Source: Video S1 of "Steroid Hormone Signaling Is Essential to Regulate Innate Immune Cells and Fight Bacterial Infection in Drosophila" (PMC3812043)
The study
The authors ask whether the steroid hormone ecdysone acts directly on hemocytes, the macrophage-like immune cells of Drosophila, at the start of metamorphosis. They express dominant-negative forms of the ecdysone receptor, or RNAi, only in hemocytes and compare these animals with controls in cell behaviour, wound response, phagocytosis, infection and gene expression.

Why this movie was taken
It is the control recording, with normal ecdysone signalling and no wound or infection. Hemocytes lying under the dorsal epithelium of a living prepupa (HmlΔ-Gal4, UAS-GFP/+) are filmed through the cuticle by time-lapse laser-scanning confocal microscopy. There is one panel, in greyscale; the signal is GFP made in hemocytes, so bright cells are hemocytes. One frame was taken per minute. The printed clock gives time after puparium formation (APF) and runs from 45 to 240 min; the caption says 1 h to 4 h APF. Playback is 7 frames per second. Scale bar 20 µm.

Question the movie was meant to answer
What do the shape and position of hemocytes under the dorsal epithelium do, if anything, during the first hours after puparium formation in a control animal?

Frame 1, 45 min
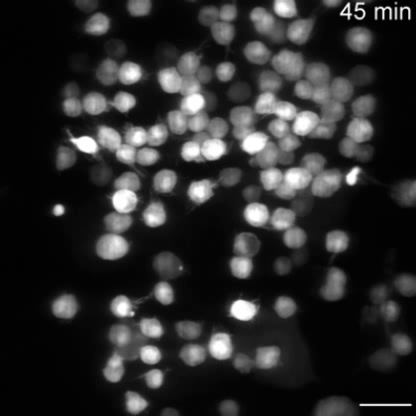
The cells here are hemocytes, mostly plasmatocytes, the fly's macrophages, lying in the body cavity just beneath the dorsal epidermis. GFP driven by HmlΔ fills their cytoplasm, while the epidermis above and the hemolymph around them are unlabelled. In larvae, many plasmatocytes are known to sit in sessile patches against the body wall while others circulate; both engulf debris and microbes. A surge of ecdysone ends larval life and triggers puparium formation. The hormone binds its nuclear receptor, EcR with its partner Ultraspiracle, and alters transcription, so any change in the cytoskeleton or adhesion could take tens of minutes to hours to appear. This control asks what hemocytes do over that period with intact signalling and no wound to attract them.

At 45 min APF the hemocytes still look larval and sessile. Most are compact, rounded cells about 10 µm across, packed in touching groups with empty spaces between. They are not featureless, though: several carry short spikes, and a few extend thin processes, some reaching toward neighbours, so actin-based protrusion is probably already possible but limited. I see few broad lamellipodia, the flat sheets that drive crawling. Differences in brightness probably combine GFP level and depth. Whether any cell is migrating cannot be judged from one frame.

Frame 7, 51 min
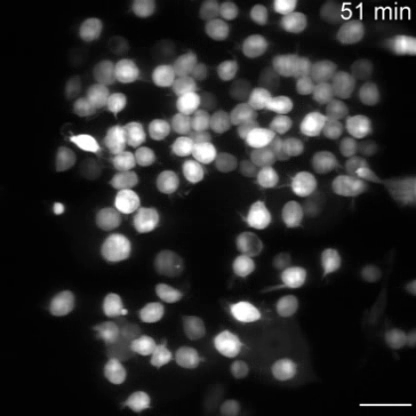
Hemocytes are already shifting and exchanging contacts, though most keep a rounded, larval-like shape and few show broad lamellipodia. One spiky cell below the central cluster moves about 8 µm in six minutes and settles against a neighbouring pair. Midway it trails a tapered process on the side it is leaving, which then shortens, as expected if actomyosin contraction is pulling in a tail still stuck to the substrate. Elsewhere a touching pair separates, and one of the two now has a thin process pointing back across the gap. A small landmark near the patch's edge hardly moves, so this is not whole-animal drift.

Other changes are too abrupt for crawling: a doublet vanishes within a minute, and a cell with a long process appears in an empty space in the final minute. These cells probably detached into, or were caught from, the hemolymph, and rows of repeated cell images at 46 min only fit floating hemocytes imaged several times during one scan. Sessile hemocytes of larvae are known to exchange continuously with the circulation (PMC4359741), so attachment here is probably reversible in the same way. Whether ecdysone has loosened it further cannot be told from this control alone.

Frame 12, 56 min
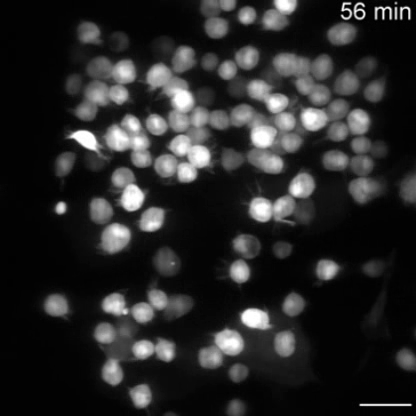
The hemocytes are now protruding more, but their activity still reshuffles contacts rather than dispersing the patch. Several cells that were nearly smooth now carry fans of fine spikes, often facing open space. The bright cell at the edge of the central gap shifts its spikes from one flank toward another within a few minutes. These are probably filopodia, actin bundles that grow, probe and retract. Broad lamellipodia remain scarce, although thin sheets could be missed with cytoplasmic GFP.

Some cells also travel. In the lower group, one tapers toward a bright neighbour, covers about 8 µm in three minutes and then slows as they touch. The spiky gap-edge cell gains a neighbour too, which closes in trailing thin processes. A leading process making contact and then contracting could explain the first movement, but passive displacement is not excluded.

The long-tailed cell that appeared at 51 min is gone by 52, so any capture was fleeting. This supports weak adhesion. Ecdysone's role remains untested here.

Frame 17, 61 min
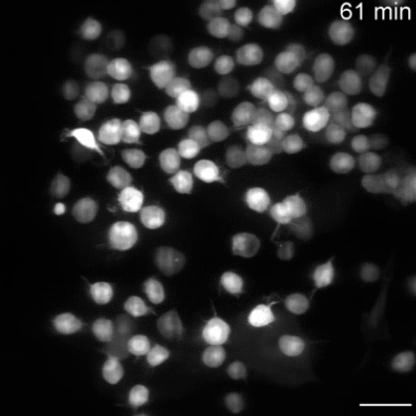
The hemocytes are starting to use their protrusions to move, and some tight clusters are loosening. Next to the central gap, a bright cell at the edge of a four-cell cluster extends a curved process about 10 µm into open space. The process splits into finer branches, then shortens as the body moves roughly 6 µm the same way, mostly in the last minute. That order suggests actin-driven extension and adhesion followed by actomyosin pulling, although one process does not prove traction. Nearby cells move in different directions, which argues against shared drift.

The process need not lead: across the gap, a cell joins its neighbour with a thin strand trailing behind. Spikes are transient too, as the earlier spiky gap-edge cell is now nearly smooth and separated from its partner. Bodies stay compact, so protrusion and detachment precede any lasting spreading.

A beaded string seen for one minute is probably a floating hemocyte caught repeatedly during the scan, showing that some cells still circulate.

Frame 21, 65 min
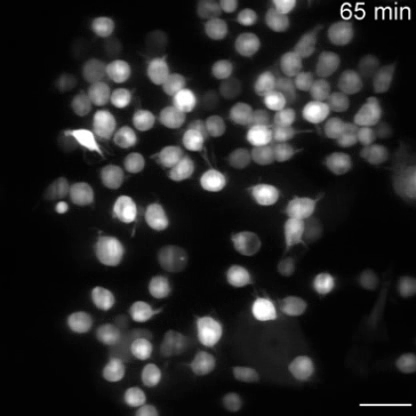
The hemocytes are still separating from neighbours by protrusion, adhesion and pulling, and now some stay linked by fine strands as they part. A bright cell at the gap's edge briefly touches a neighbour, then moves away, about 4 µm in all, with spikes on its advancing side. By 64 min thin strands span the space to another cell behind it. These are probably retraction fibres or stretched contacts, though new filopodia are possible. The neighbour it left presses against another cell instead, so contacts also re-form.

Across the gap, one of a pair sends a branching process toward a dim cell, and its body then shifts about 8 µm that way. This second process-then-body sequence strengthens the traction idea. A nearby cell moving apart instead has a tapered rear, which shortens by 65 min.

Protrusions remain short-lived: the curved process seen at 61 min is gone, and a bipolar spiky cell has rounded up. Lasting spreading is still absent. Another beaded trace, at 64 min only, again suggests a circulating cell.

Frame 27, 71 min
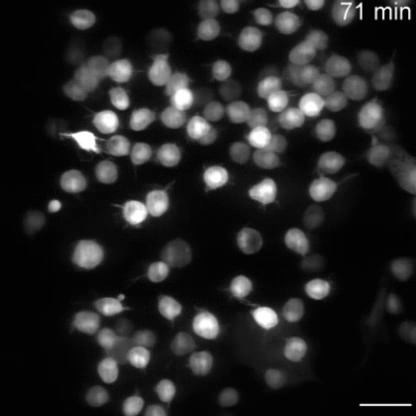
The hemocytes are still breaking some contacts and forming others, and a few now travel farther, so the patch loosens without simple mutual repulsion. In the lower group, the cell that carried a pointed process at 65 min moves about 11 µm that way at roughly 2 µm per minute, spinning out a thin strand toward the neighbour behind it before separating. On the far side of the gap, the upper cell of a spiky pair leaves in the direction of its spike, mostly within two minutes. With the earlier cases, this favours protrusion, adhesion and actomyosin pulling over passive drift.

Two bright gap cells instead draw together and stay touching for several minutes. One has spikes on its far side that narrow to a tapered tail, probably a retracting rear. The linking strands seen at 65 min are gone, as expected of retraction fibres.

One of another pair disappears within a minute, probably detaching into hemolymph. A small GFP-positive body, perhaps a bleb or hemocyte debris, is on one lower cell from 66 min. A similar body sat against the same cell from 45 to 59 min, so the cell may be holding or handling it. Bodies remain compact, without lasting lamellipodia.

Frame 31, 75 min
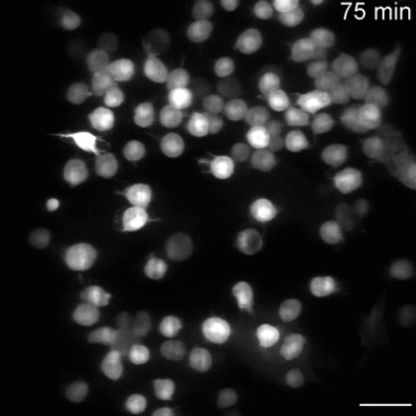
The hemocytes keep moving by sending out thin processes, and the central gap widens as cells on one flank leave it. The clearest case is a bright gap cell: it extends a fine process that reaches a dim, vacuole-like neighbour by 74 min. Its body then shifts about 5 µm that way in the last minute. This third process-then-body sequence again fits adhesion followed by actomyosin pulling.

On the gap's flank, another cell moves steadily about 13 µm in four minutes, with a pointed end leading for part of the way. Two neighbours move the same way, so hemolymph flow or tissue movement may contribute, although the dim cell stays put.

Contact need not stop movement: one of a spiky pair pivots about 7 µm around its partner while they stay touching. At 73 min only, a long beaded trace crosses the gap, probably a circulating hemocyte imaged repeatedly. Bodies remain compact, so greater motility still precedes lasting spreading.

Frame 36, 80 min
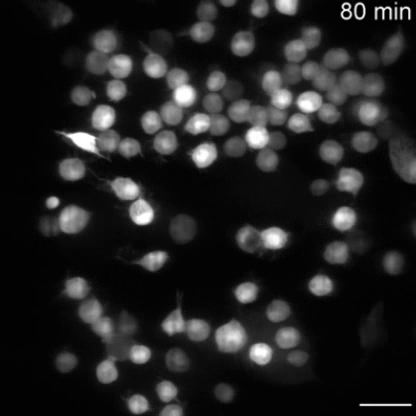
The hemocytes continue to crawl by protrusion and traction, and adhesion now steers them as well as holding them. The bright gap cell completes the approach begun at 75 min: it touches its dim, vacuole-like neighbour within about a minute, then swings around its side while staying attached. It travels roughly 11 µm, mostly by 78 min, as the neighbour barely moves. Cortical pulling at a shifting contact would explain this better than shared drift.

A spiky cell bordering the gap gives another process-first case, following its spikes about 8 µm at a fairly steady pace. By 80 min those long spikes are gone, probably absorbed or retracted as the body advanced.

On the gap's far flank, a bright cell appears abruptly at 78 min and is still there at 80. It was probably captured from hemolymph, and unlike the fleeting arrival at 51 min it has held so far. One cell cannot show that adhesion has strengthened overall. Bodies remain compact, without lasting spreading.

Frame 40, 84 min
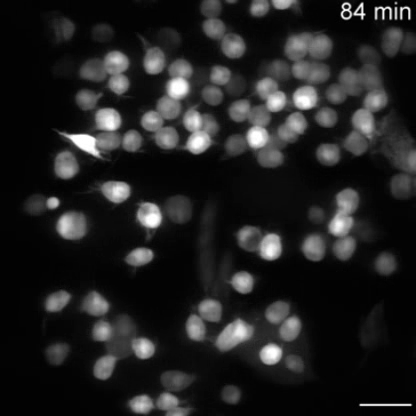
The hemocytes are still exchanging partners, and this interval shows that a long process does not fix where a cell goes. Beside the gap, a tailed cell moves about 5 µm in the direction of its tapered process, which is gone by 84 min, so that process was probably a leading extension. In the lower group, however, a cell withdraws a long process by about 82 min and moves 8 µm roughly at right angles to it, pressing against its neighbour, which shifts too. Some processes therefore probably probe without gaining traction.

The touching bright pair beside the gap separates by 82 min as both cells move apart. On the far flank, another cell moves about 8 µm to join a bright neighbour, so contacts also form. Nearby, one cell vanishes as a similar one appears 14 µm away within a minute, suggesting detachment and recapture or two different cells.

A large lower cell lengthens from about 12 to 15 µm, although overlap with another cell is possible. Most bodies remain compact, but a bright spindle-shaped cell holds its shape and position, an exception to my earlier generalisation.

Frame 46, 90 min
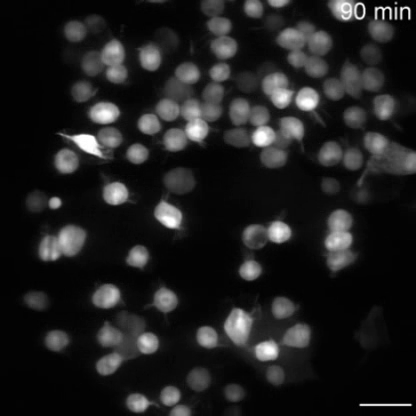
The hemocytes are crawling farther, and a few now look angular as well as spiky. In the lower group, one cell leaves its cluster and moves about 17 µm at roughly 3 µm per minute. A long process extends ahead of it at 88 min, but the cell was already moving steadily, so that process did not start the movement; traction was probably coming from a series of short-lived adhesions.

A bright cell left of the gap slides against a dim neighbour, lengthens with spikes at both ends, then becomes angular as the neighbour moves off. The large lower cell also gains corners and no longer looks rod-like. Both probably pull between several anchored points, perhaps an early step toward spreading, though most cells stay round.

Exchange with the hemolymph continues. A banded cell appears at 88 min against a large cell, which shifts about 4 µm, and both hold to 90 min. A bright cell in the upper cluster vanishes in the final minute, probably detaching, and strings of cell images at 85 min only fit circulating cells.

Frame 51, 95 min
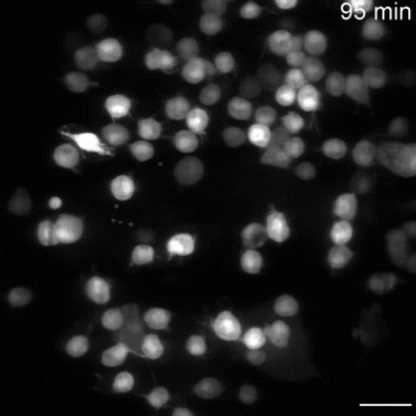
The hemocytes are still cycling between reaching out, moving and rounding up. The angular bright gap cell first rounds off while holding nearly still, sending long spikes into the gap by 91 to 92 min. Its body then moves about 12 µm overall, accelerating as it heads roughly toward where the downward spike pointed, which again fits adhesion followed by actomyosin pulling. The large lower cell also loses its corners by 93 min, so the angular shapes I called a possible early step toward spreading were reversible.

A cell below the vacuole-like neighbour closes a short gap, apparently behind a fine process, and stays attached. In the lower group a thin strand links two cells by 94 min although they have not moved apart, so it is probably a new extension rather than a retraction fibre.

One dim cell at the gap's upper edge becomes wedge-shaped, perhaps flattening, though overlap is possible. The captured banded cell still holds, while repeated cell images at 94 min fit continued circulation.

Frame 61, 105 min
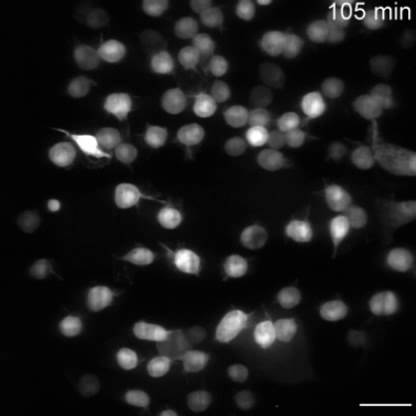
The hemocytes are dispersing more clearly now: a typical cell covers about 1.2 µm per minute, against about 0.9 in the first half hour, and some processes keep their direction for minutes. The lowest of a three-cell chain right of the gap leaves its partners and travels about 21 µm, averaging 2 µm per minute with brief slower spells. The trio around the vacuole-like cell also breaks up: its bright member moves 8 to 10 µm, mostly between 98 and 100 min, then holds.

Below the gap, a pair touches until about 100 min. One then extends a roughly 10 µm process away from its partner by 102 min, and its body follows about 4 µm as the process shortens, again suggesting adhesion and actomyosin pulling.

A dim, broad body in the lower group, which has been ringed by brighter hemocytes since the first frame, shifts about 15 µm together with attached neighbours while cells nearby hardly move. They may be towed through contacts, though local flow or tissue movement is possible.

Capture remains reversible: the banded cell and its large partner are gone by 99 min. A cell near the lower clump at 100 min is also gone by 101, when a similar one appears about 27 µm away and holds so far, perhaps the same cell caught again. Some bodies lengthen, but broad lamellipodia remain scarce.

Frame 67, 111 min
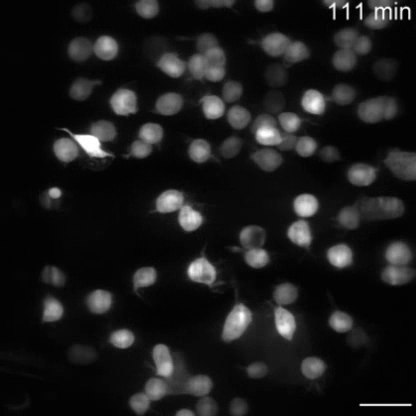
The hemocytes keep the faster pace of the last interval, about 1.2 µm per minute for a typical cell, though adhesion at a process tip still does not guarantee pulling. The clearest run starts from a cell whose long process already reached toward its bright gap neighbour at 105 min: its body follows about 17 µm, mostly by 109 min, and the pair touches by 111. Right of the gap, a tailed cell moves about 10 µm in the direction of its tail, which shortens as the body advances. Both fit protrusion followed by actomyosin pulling.

The large elongated lower cell shows the opposite outcome. It raises a fan of processes, bridges to a bright neighbour by 109 min, then loses the bridge and probes elsewhere while its body hardly moves. That neighbour's dim former partner leaves at 4 to 5 µm per minute, too different in direction for shared drift.

A second bright cell appears against a gap-edge cell at 107 min and stands clear of it by 108. Together they have about twice the area and GFP signal of the original cell, which argues against division, so it was probably captured from hemolymph. Processes are longer, but bodies remain compact.

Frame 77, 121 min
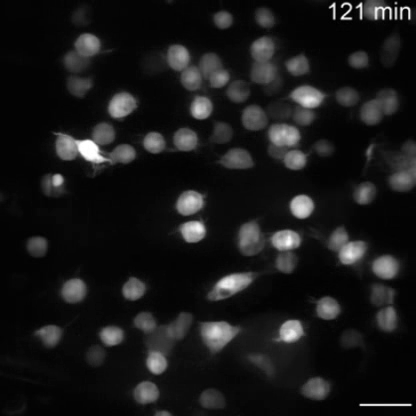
Some hemocytes are now changing the shape of the whole cell body as they crawl. The gap cell that fanned out processes at 111 min bridges to the pair containing the vacuole-like cell by 114 min. Its body then follows and broadens against the pair while its rear is drawn out. By 121 min it has come free as a spindle about 20 µm long, roughly twice its earlier length, still pointing a fine tip toward another neighbour. Stable adhesions at both ends, with actomyosin tension between them, would explain this stretching. The dark hole in it may be a vacuole or phagosome.

The large lower cell becomes a broad triangle by 118 min and keeps it to 121, so "bodies remain compact" no longer fits every cell. Earlier angular shapes reversed, however.

Right of the gap, a dim cell extends a process toward a bright one, pours its body after it and makes contact, another process-first case. A cell left of the upper cluster instead extends and withdraws a long process, barely moving. Most hemocytes remain rounded, so spreading is uneven.

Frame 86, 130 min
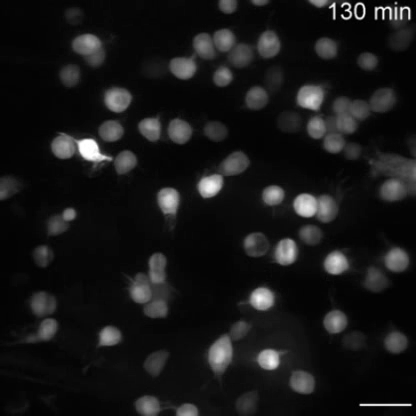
The hemocytes are still cycling between stretching and rounding up. The spindle-shaped gap cell follows fine processes about 12 µm, mostly by 127 min, draws in its long rear and is nearly round by 129. Its stretching was therefore a transient crawling step, with rear release by actomyosin probably restoring the round shape. Its dark hole disappears from view, perhaps through rotation. The large lower triangle instead narrows into a tapered body and remains elongated, touching a small dim cell by 130.

The bright pair in the gap bristles with filopodia, touches and travels together for 11 to 16 µm. The two then part: one follows spikes already pointing away at 127 min, while the other approaches a different neighbour.

In the lower group, an attached clump jumps about 15 µm between 124 and 125 min, stopping against a spiky cell that hardly moves. This is too abrupt for crawling and suggests that flow or tissue movement carried it, although its contacts held.

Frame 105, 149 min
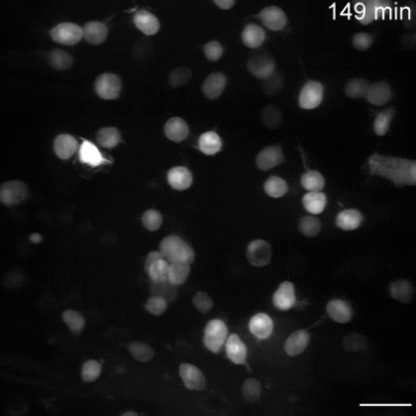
Individual hemocytes keep dispersing at a steady pace, about 1.3 µm per minute for a typical cell, while adhesion still holds some in place. The longest run so far, over this longer interval, starts beside the very bright angular cell: a dim hemocyte-sized neighbour leaves it and covers about 26 µm by 143 min, near 2 µm per minute. A thin strand reaches the lower clump by 139 min, before its body touches.

The vacuole-like cell hardly moves as its bright partner becomes angular, with processes at opposite corners at 136 min, slides around it, then departs about 20 µm in all. Above, a gap cell sends spikes upward by 136 min, becomes teardrop-shaped and follows about 17 µm, briefly touching a neighbour. Both fit adhesion and actomyosin pulling.

Shape remains reversible: one lower cell stretches into a spindle by 139 min and is round again by 149, while the large tapered cell becomes oval. The very bright cell instead stays anchored, its fringe of processes changing. Several dim cells in the upper cluster disappear by 143 min, through detachment, migration or a change of depth.

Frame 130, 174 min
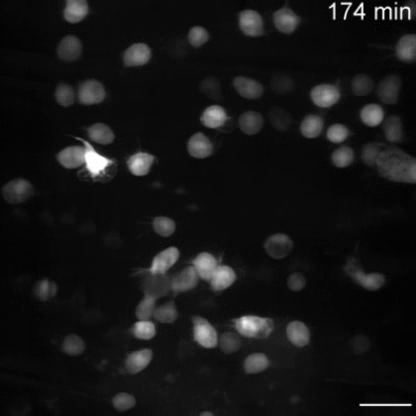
The hemocytes are now gathering as well as dispersing, and one keeps a spread shape longer than the earlier reversible ones. The lower clump opens by about 157 min into a clear rosette around its dim, broad centre. A dim body ringed by brighter cells has been followed in this group since 45 min, so the association is old even though the attached cells change. The centre may be a weakly labelled hemocyte or material being examined, and it acts as an adhesive hub. One bright cell below it follows an upward process and crawls about 27 µm to join. A second, with a process already toward the rosette at 170 min, appears to follow quickly and touches the first by 174. Chance contact could explain this as well as attraction.

A third bright cell there broadens into a triangle by 157 min, draws out a tail and stays elongated to 174, hardly travelling. Its dim, textured margin suggests a thin lamella.

Right of the gap, a touching pair moves about 15 µm in four minutes along a process present at 149 min, helping empty that region. Most cells remain rounded, and the very bright cell stays anchored while extending a long process.

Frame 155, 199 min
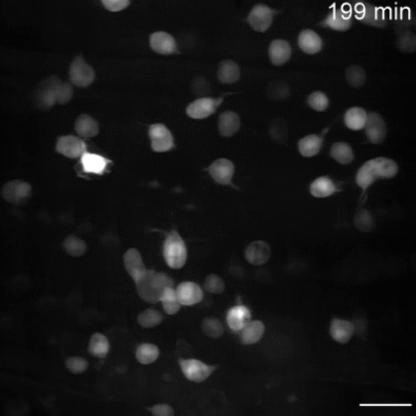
The hemocytes are now mostly spread out singly, and many are polarised, with one or two tapered processes. The longest run so far belongs to the cell right of the gap that had a long process at 174 min. It follows that direction and then continues, covering about 41 µm in bursts near 3 µm per minute with pauses, as expected if traction is repeatedly lost and regained. At 195 min it meets the tail of a large elongated cell, perhaps two overlapping, then moves on.

The rosette works as a reversible adhesive hub. Its bright pair splits by 178 min; one cell rejoins by 199, while the other sends spikes outward at 191 and follows about 12 µm. The dim centre bends into a crescent and rounds up again, so it is deformable, probably cellular.

The cell I described as staying spread has rounded by 199 min, so that shape was also reversible; a neighbouring bright cell stays spindle-like or angular instead. The very bright cell loses its long process but remains anchored.

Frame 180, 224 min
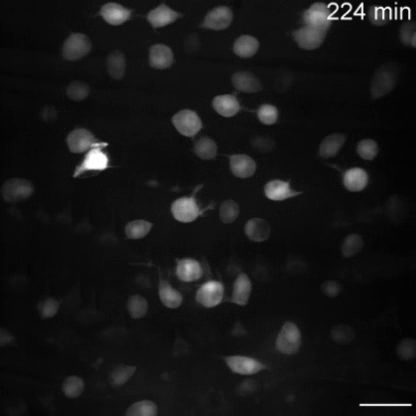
The rosette comes apart, and hemocytes gather again without its dim centre. That centre is round at 203 min, with an elongated cell attached. By 204 a similar ring-like body, also with a cell attached, lies about 29 µm away near the very bright cell. It stays there to 207, and both are gone at 208. This is probably the same body, carried too fast for crawling and then lost to the hemolymph. Its brighter rim, thicker on one side, could be a flattened hemocyte around a large object or a single vacuolated cell. One bright former member stays behind and is joined by others, including the lower pair that had split by 203. My hub idea is therefore weakened: cell-cell adhesion or chance contact could be enough.

The bright cell above shows polarised crawling clearly. Its spikes point right at 216 min, its body follows while trailing strands at 220, and by 224 the strands are gone and new processes branch ahead. The lowest bright cell travels about 20 µm behind a pointed tip, mostly by 216, then settles as a spindle. Well-separated cells also cover more ground, about 7 µm net in ten minutes against about 5 in the half hour before 195 min, mainly by holding a heading better.

The very bright cell stays anchored but draws out a broad, strutted extension, possibly a lamella. Most cells elsewhere remain separate and compact.

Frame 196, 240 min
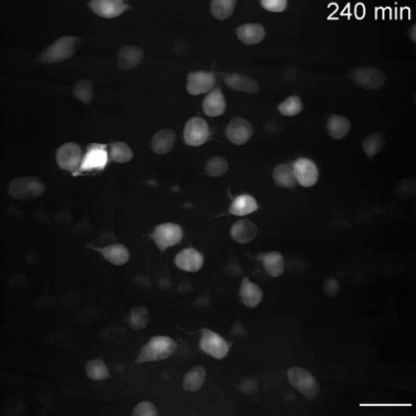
The hemocytes are now crawling actively as mostly single cells, and the four-cell group below the gap comes apart. Its brightest member travels about 29 µm at nearly 2 µm per minute, with a process pointing downward at 232 min. Another follows its tapered tip about 26 µm the other way.

The clearest traction case is right of the gap: a cell extends a process of roughly 20 µm by 232 min, its body stretches into a spindle by 235, and it is rounder by 240 against a dim neighbour, as adhesion followed by rear contraction predicts. The cell whose branches I placed "ahead" at 224 withdraws them and moves the opposite way, so those branches only probed.

Contacts still form: one cell crawls about 30 µm to the anchored, very bright cell, touching it by 237 min.

Since 45 min, packed, weakly sessile hemocytes have become dispersed, motile and intermittently polarised. Broad, lasting lamellae remain rare, and this control alone cannot show that ecdysone acts directly on them.

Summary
Hemocytes beneath the dorsal epidermis form a weakly adhesive population that exchanges cells with the hemolymph, as larval sessile patches are known to do (PMC4359741). At 45 min APF they are mostly round, about 10 µm across and packed in touching groups, with short spikes. From about 61 min, some extend a thin process that shortens as the body follows, as expected if actin-driven protrusion and adhesion precede actomyosin pulling. Other processes only probe and withdraw. Contacts break and re-form throughout, so the patch loosens without simple repulsion. One dim body keeps a changing ring of attached hemocytes from 45 min until about 203 min, then is probably swept away.

A typical cell speeds up from about 0.9 to 1.3 µm per minute over the first hour or so, then holds that pace. The best runs reach 2–3 µm per minute. Typical net travel in ten minutes doubles from about 3.5 to 7 µm, the later gain coming mainly from straighter paths. From about 121 min more bodies stretch into spindles or triangles, but most round up again, probably by rear release. At 240 min hemocytes are mostly single, and several are tapered. About 45 are visible, against roughly 105 at the start, so local dispersal probably combines with detachment, migration out of view or changes in depth; cells also dim by about 40%, so some faint ones may be missed. In other work, hemocytes leave the dorsal patches at this stage, and ecdysone makes cultured larval hemocytes motile (PMC3863427). Its role was not tested in this animal.

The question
In this control animal, hemocytes change from compact, clustered cells to dispersed, actively crawling cells that are intermittently elongated. The movie answers this clearly for position and only partly for shape. The 45 and 71 min frames show the crowded, rounded state loosening; 95 and 130 min show more open spacing with tailed cells; 240 min shows mostly separate cells, several pointed or spindle-like. Cells with a neighbour within 11 µm fall from about two thirds to about 15%. Shape change is real but uneven and usually reversible: clearly elongated bodies rise only from about one in seven to one in four, mean size does not grow, and lasting broad lamellae are rare, although cytoplasmic GFP could miss thin sheets. In the authors' companion recording of a receptor-blocked animal, the same measure gives only about 1 µm of net travel in ten minutes for most of the movie. That supports a need for ecdysone reception in hemocytes, but it is one animal of each kind, and this control alone cannot show it.

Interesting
1. Hemocytes appear and vanish within a minute, and beaded traces suggest circulating cells. Fewer cells remain in view, so release may exceed capture. I am fairly confident of exchange but unsure of the balance. Photoconverting the patch and then imaging at several depths and counting converted cells in hemolymph would separate release, crawling and depth change.

2. The very bright, spiky hemocyte shifts only about 8 µm from 45 to 240 min while its processes change and neighbours come to touch it. It may be a distinct adhesive state, or be held by a local structure such as a muscle or nerve; sensory neurons are known to promote hemocyte adhesion in larvae (PMC5537569). Its anchoring is clear, its cause unknown. Labelling integrins, nerves and muscle, and seeking similar cells in other animals, would help.

3. Long processes often precede body movement but sometimes withdraw without it. Adhesion at the tip may decide which, though this is a guess. Imaging F-actin with tagged talin, and reducing talin or myosin II in hemocytes, would test whether adhesion and contraction convert probing into travel.

